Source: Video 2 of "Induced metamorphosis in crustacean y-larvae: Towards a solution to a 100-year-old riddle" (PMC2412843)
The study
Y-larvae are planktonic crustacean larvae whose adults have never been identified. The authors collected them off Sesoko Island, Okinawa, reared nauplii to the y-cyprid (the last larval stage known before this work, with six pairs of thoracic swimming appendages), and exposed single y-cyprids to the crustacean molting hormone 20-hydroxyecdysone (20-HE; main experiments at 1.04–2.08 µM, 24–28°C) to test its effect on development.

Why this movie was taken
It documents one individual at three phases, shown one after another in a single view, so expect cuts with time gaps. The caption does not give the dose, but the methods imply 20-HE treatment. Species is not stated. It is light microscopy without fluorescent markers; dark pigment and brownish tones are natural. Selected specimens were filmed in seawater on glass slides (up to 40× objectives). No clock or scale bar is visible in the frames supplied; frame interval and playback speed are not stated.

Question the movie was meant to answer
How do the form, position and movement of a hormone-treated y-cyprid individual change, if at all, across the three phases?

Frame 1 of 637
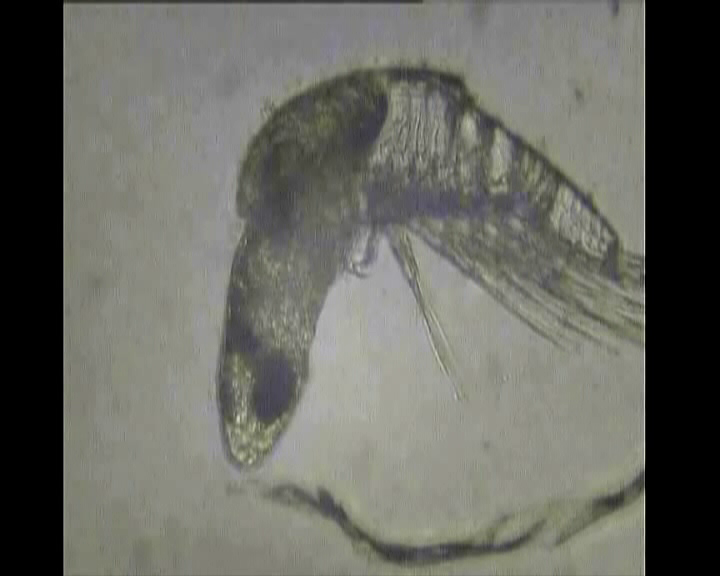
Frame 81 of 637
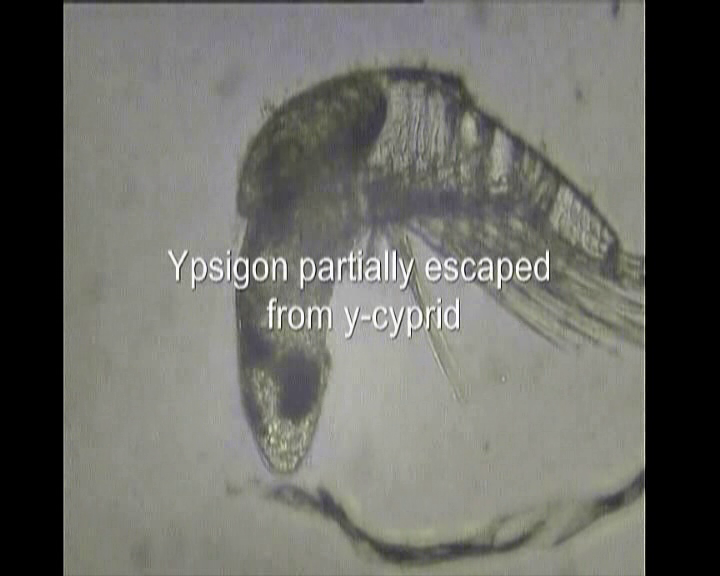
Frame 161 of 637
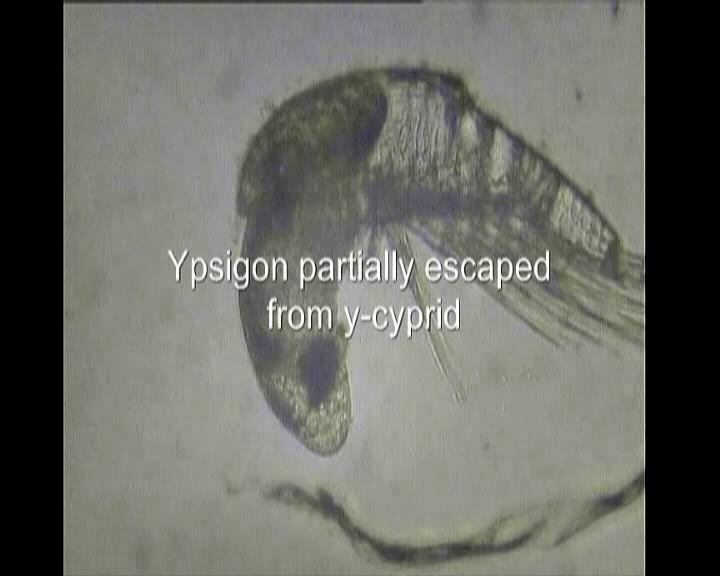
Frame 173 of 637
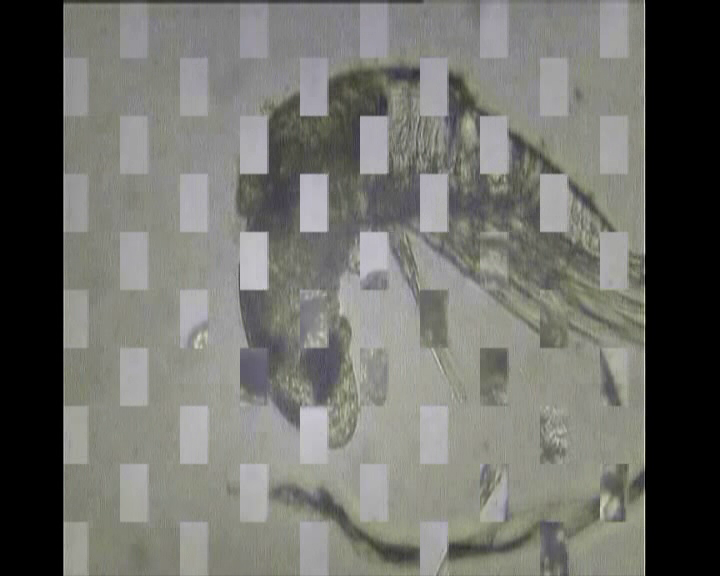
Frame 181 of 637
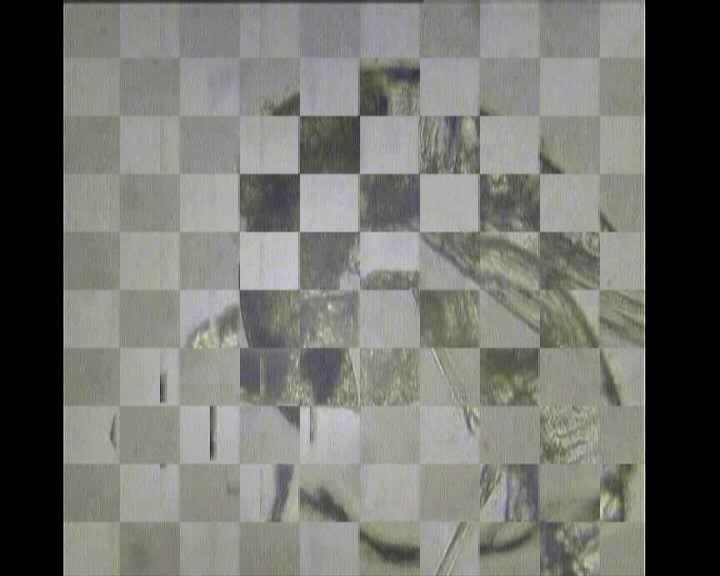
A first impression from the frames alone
A motile, limbless, unsegmented, slug-like stage leaves the six-limbed y-cyprid cuticle. Seen: a granular sac with no visible limbs projects from the front of an armoured, setose larva (1-173). It later lies mostly outside the pale shell (197-357), then clear of it (507-637), and it bends under its own power. Background: the y-cyprid was the last stage known, so this is a stage beyond it. Inference: losing limbs and armour in one moult, while keeping active body-wall movement, suits an animal that must squeeze into a host, as the vermigon of rhizocephalan barnacles does. No host is shown, and an abnormal product of hormone exposure cannot be excluded from one individual.

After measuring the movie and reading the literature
Slug-like stage crawls out of y-larva skin
A y-larva from a hormone study is filmed leaving its armoured, six-limbed skin as a soft body without visible limbs that bends under its own power, which is the discovery the source paper itself announced in 2008.

The test this claim most needs, comparison with untreated larvae, cannot be run: no control movie is supplied and I found no control numbers in the paper. What follows is what the pixels do show.

A y-larva is a tiny armoured crustacean with segments and six pairs of swimming limbs. This movie follows one individual as a soft body leaves that armour. In the first phase the granular body, carrying dark eye pigment, hangs from the front of the larva while the thorax behind is already empty. Its tip sweeps 69 pixels while the shell and a debris fibre stay within 2 pixels, so the animal moves itself.

In the second phase it rests, then shortens, withdraws its rear and shifts the shell as it pulls. The caption 'Completely free' comes early; the rear clears the shell at about frames 375-395. At 413-419 the rear flicks back, with intermediate postures that rule out a splice. In the third phase the animal is a smooth spindle and almost still. Its travel away from the shell, roughly a quarter of a body length by eye, was not filmed. I also found no clear peristaltic wave.

All four ypsigon movies show a body without visible limbs, while the y-cyprid movie shows beating limbs. Movement against an independent reference is measured in two of the four: here and in S3, where one end moves 41 pixels relative to the shell in one window but only 4 in another. S4 and S5 change shape, without such a reference.

A living moult is the best reading. The authors' electron microscopy shows epidermis under a new ultrathin cuticle, and they report a second moult. Passive squeezing fits poorly with shortening and flicking. A hormone-forced abnormality remains possible in the absence of controls. The parasitic role is inference from likeness to the rhizocephalan vermigon; no movie shows a host.

Nothing in the finding is new. The paper's abstract announces this limbless, slug-like stage, its Results cite this movie, and its Discussion makes the vermigon comparison; Figures 1-5 show the stage. The 2009 follow-up argues for convergence, and a 2022 paper still calls the ypsigon's role unknown.

One small question remains. The sectioned ypsigon, a different animal, has degenerating muscles, yet this one pulls and flicks. Muscle staining of ypsigons filmed at a known rate, beside untreated y-cyprids, would address it.

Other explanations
1. Hormone-forced or premature product: about 15% that important details of form are abnormal, about 5% that the whole stage is an artefact. For: no control numbers; degenerating muscle and eyes. Against: authors report several 'species', low micromolar dose, new cuticle, second moult, and movement until preservation 48 h after emergence. Not excluded.
2. Dying tissue squeezed out passively: about 2%. Against: sweep, shortening, pauses and flick with static shell and fibre; S3 end moves 41 px relative to its shell. For: near-stillness in phase 3 and in S3 at 200-345.
3. Drift, flow or editing: under 1% for the movement in phases 1-2; cannot be judged for the off-camera travel before phase 3.
4. Folded limbs or rudiments inside: about 5%. The labelled section (Fig. 2A, one animal) shows none, but one section cannot exclude them.
5. A separate parasite leaving the larva: under 1%; the carried-over eye pigment and the emptied cuticle argue against it.

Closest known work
PMC2412843 (the source, opened): same observation, same interpretation; nothing in the first reader's finding is left as new.
PMC2678073 (passages opened): 2009 follow-up; same ypsigon-vermigon comparison, and its phylogeny supports separate origins. It differs in using molecular and larval-character data.
PMC9671813 (passages opened): 2022 y-cyprid morphology; credits the ypsigon to 20-HE treatment, calls its role unknown, and figures an exuvium with a ypsigon exit opening. It differs in describing the cyprid, not filming escape.
Other papers were seen only as search hits. Only openly licensed PMC papers were searched, so untreated moults reported elsewhere cannot be excluded.

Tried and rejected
Splice or dissolve at 413-417: rejected.
Drift or flow: rejected for phases 1-2 by fibre and shell tracks.
Length by threshold at frame 397: failed, mask merged body and shell; not used.
Travelling peristaltic wave: not found in this movie's kymograph, so 'peristaltic' is not verified here.
S3 motion map: contaminated because the shell also moved; replaced by tracks relative to the shell, which gave a near-null in one window and 41 px in another. S3 has a large jump at about frame 477, so later frames were not used.
S4 length: confounded by focus and tilt.
Crawling several body lengths: stated in the text; not shown in this movie and not measured in S3 or S4.

